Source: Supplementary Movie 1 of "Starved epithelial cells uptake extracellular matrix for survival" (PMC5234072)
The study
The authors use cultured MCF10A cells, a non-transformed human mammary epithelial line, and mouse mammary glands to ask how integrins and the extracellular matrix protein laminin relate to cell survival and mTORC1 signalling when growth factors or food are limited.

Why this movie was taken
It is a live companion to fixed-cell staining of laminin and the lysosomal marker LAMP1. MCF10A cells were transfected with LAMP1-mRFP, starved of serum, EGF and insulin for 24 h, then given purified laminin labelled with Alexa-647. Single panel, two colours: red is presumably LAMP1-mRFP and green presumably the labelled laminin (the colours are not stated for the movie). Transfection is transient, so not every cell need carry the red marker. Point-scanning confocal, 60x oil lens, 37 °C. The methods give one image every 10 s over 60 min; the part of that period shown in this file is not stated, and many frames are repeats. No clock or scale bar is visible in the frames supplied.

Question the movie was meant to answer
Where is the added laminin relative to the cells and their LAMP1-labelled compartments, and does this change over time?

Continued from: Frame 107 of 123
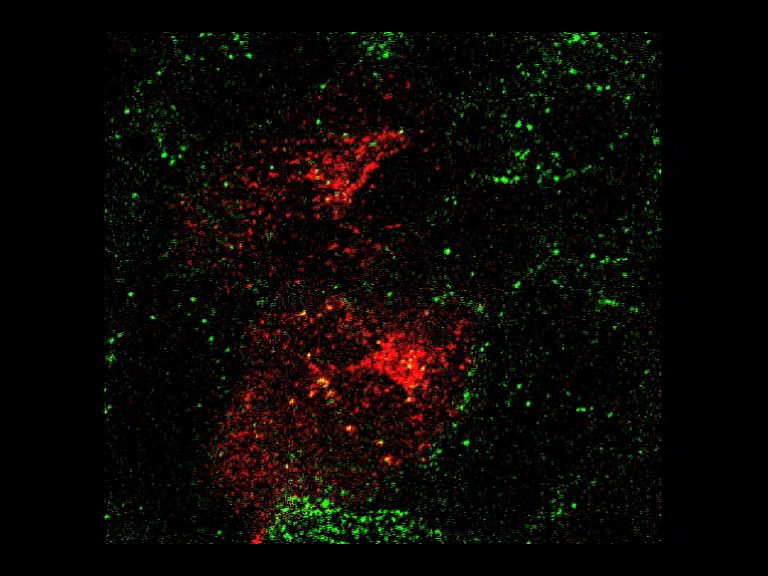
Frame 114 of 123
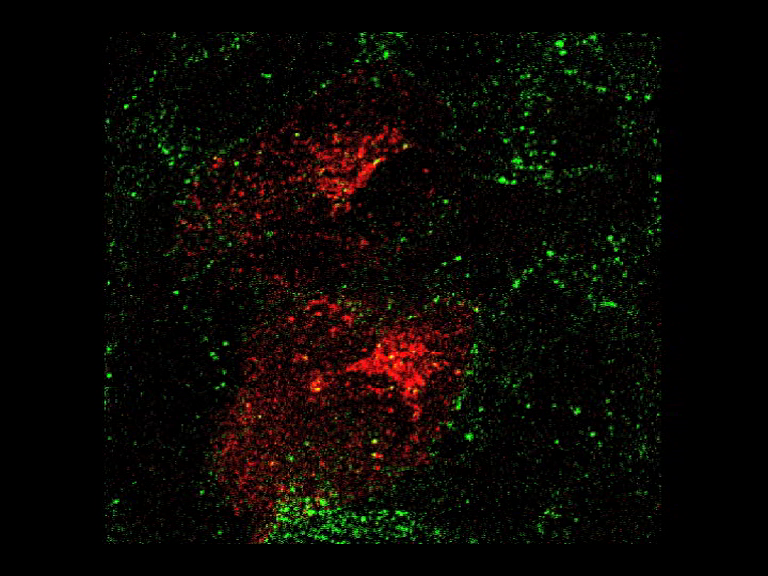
Laminin again lies against the upper cell's juxtanuclear LAMP1 compartments, with an elongated double-positive spot on the cluster's nuclear edge and a smaller one at its upper tip. Laminin has marked this end of the cluster in several successive images, so laminin-bearing endosomes may be reaching the gathering zone repeatedly, but the spots change position and brightness and no arrival is visible, so each contact may be brief.

In the lower cell, the irregular central double-positive patch is now a compact group, with laminin concentrated on its lower side. Its position close to the previous patch suggests a site that keeps laminin, though several touching late endosomes or lysosomes could form it. Small overlaps remain in the juxtanuclear cluster, which has regained its downward branch. The scatter toward the base has thinned to two clear spots, the upper one richer in laminin than LAMP1, and the upper-left overlap has faded: turnover again, though more compartments overlap laminin than in the first images.

The laminin spot between the cells, if the same one, has shifted again. The broad patches persist.

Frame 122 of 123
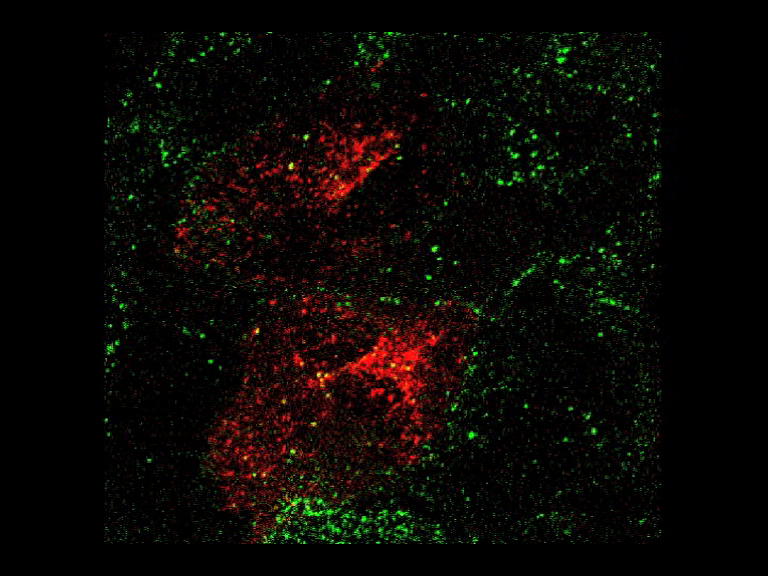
Laminin still lies in LAMP1 compartments of both starved cells at the end, at a shifting set of sites. In the lower cell, the central double-positive patch has resolved into about three small spots, so this patch is probably several touching late endosomes or lysosomes rather than the single sharp compartment seen earlier. The juxtanuclear cluster now sends a thin arm of LAMP1 compartments toward them, possibly along shared microtubules, and keeps two clear overlaps. The pair toward the base has gone, while separate double-positive spots dot the left cytoplasm and upper-left margin.

In the upper cell, the elongated laminin spot on the cluster's nuclear edge has given way to a weaker streak farther along that edge, with laminin still at the upper tip, consistent with a moving compartment or brief contacts. Two bright double-positive spots lie outside the cluster, which has narrowed along the nuclear hollow.

Extracellular laminin remains abundant. Overall, the movie fits a small fraction of laminin entering mobile late endosomes or lysosomes. Overlap is higher than at the start, but it has fluctuated and laminin signal as a whole has brightened, so accumulation is suggested rather than proven; degradation is not shown, and the movie cannot test whether laminin feeds mTORC1.

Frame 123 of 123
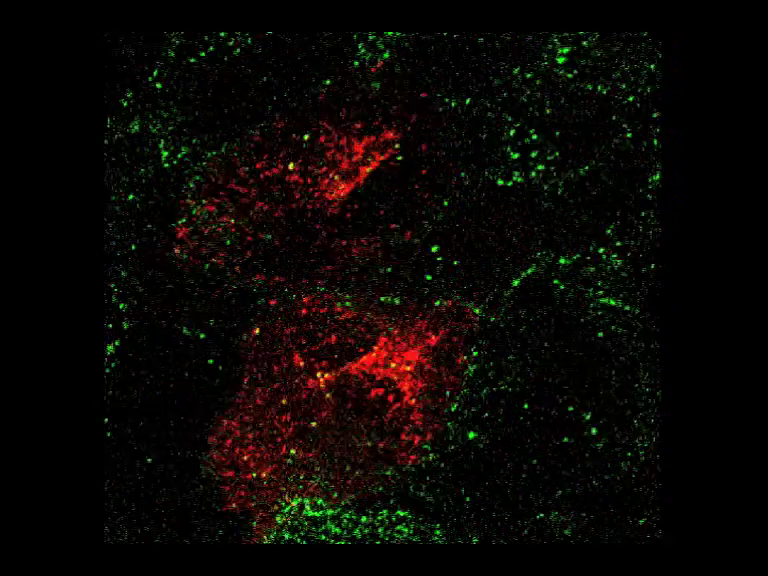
The cells show no new behaviour here. Every double-positive spot holds its place and shape, including the trio at the tip of the lower cell's LAMP1 arm, the two overlaps in its juxtanuclear cluster and the two bright spots outside the upper cell's cluster. Laminin between the cells and in the broad patches is also unchanged. Lysosomes in these cells rearranged between every earlier pair of distinct images, so such complete stillness almost certainly means this is the same exposure repeated, not that trafficking has stopped. The slightly weaker LAMP1 in the scattered peripheral puncta is a compression effect, not loss of lysosomes.

The trio's persistence therefore adds no support for several touching late endosomes or lysosomes, and the conclusion stands: a small fraction of laminin probably reaches mobile LAMP1 compartments, while its breakdown and any effect on mTORC1 remain untested here.

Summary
Epithelial cells bind laminin through integrins, and matrix can be internalised and passed through endosomes to lysosomes, where in other work proteases degrade cargo and mTORC1 senses amino acids. Serum-starved mammary cells take up laminin and gain amino acids in earlier work (cited in PMC10791009). Times are frame numbers, because elapsed time is unknown; the file holds 17 distinct images, each repeated.

At frame 1, both starved cells gather LAMP1 compartments beside a probable nucleus, with others scattered outward. Laminin is mostly outside them, with overlaps no commoner than chance. From frame 9, discrete double-positive spots appear in the lower cell, and by frame 24 in the upper cell. Many come and go, but one central spot in the lower cell stays from frame 39 to 99, holding a fixed distance from the lysosome cluster as the cell moves, so it is probably one compartment retaining laminin. By frame 107 it has left; a changing group replaces it. From frame 77, laminin repeatedly marks the upper end of the upper cell's cluster. That cluster tightens and spreads; the lower one changes outline at similar size. Frame 123 repeats 122.

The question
The movie answers partly. Most laminin stays outside the two LAMP1-marked cells, in patches and spots that may be matrix, surface-bound or inside unmarked neighbours. A small fraction coincides with LAMP1 compartments, both near the nucleus and in the outer cytoplasm. In the lower cell, strong overlaps are nearly three times as frequent as local displacement predicts, so chance crossing does not explain them all. They rise unevenly, from about 5 per image in frames 9–32 to 11 in frames 99–122, and from about 1 to 4 in the upper cell. Laminin spots become more numerous too and laminin signal brightens generally, so this suggests but does not prove accumulation.

Uptake is the likely explanation, but no laminin spot is followed from the surface into a lysosome. One optical plane cannot exclude overlap in depth, and without a fed control starvation's role is untested.

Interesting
The lower cell probably crawls slowly. Its cluster shifts by about a seventh of the cell's width while the basal laminin patch barely moves; the upper cell and neighbours shift less in the same direction. Its rear margin moves more than its front, and an extension grows alongside the patch, clearest from frame 99. A laminin spot near its lower left stays fixed as the cell passes, unlike the central spot, so the first is probably substrate-held and the second internal. Confidence is moderate; track membrane-labelled cells with and without integrin-blocking antibody.

Outside the marked cells, laminin changes form. The patch beyond the upper cell loses about half its signal by frames 107–122 and breaks into spots, while the basal patch stays bright, arguing against bleaching. Short rows also appear by frames 99–123. Clustering, endocytosis, fibril assembly or focus are possible. Confidence is moderate for the change, low for cause; test with z-stacks, membrane labelling and dynamin or macropinocytosis inhibition.

Lysosome clusters change shape without an obvious matching change in laminin overlap, suggesting positioning and loading are separately controlled. Confidence is low with two cells; perturb dynein or kinesin-1 and measure uptake with faster volumetric imaging.

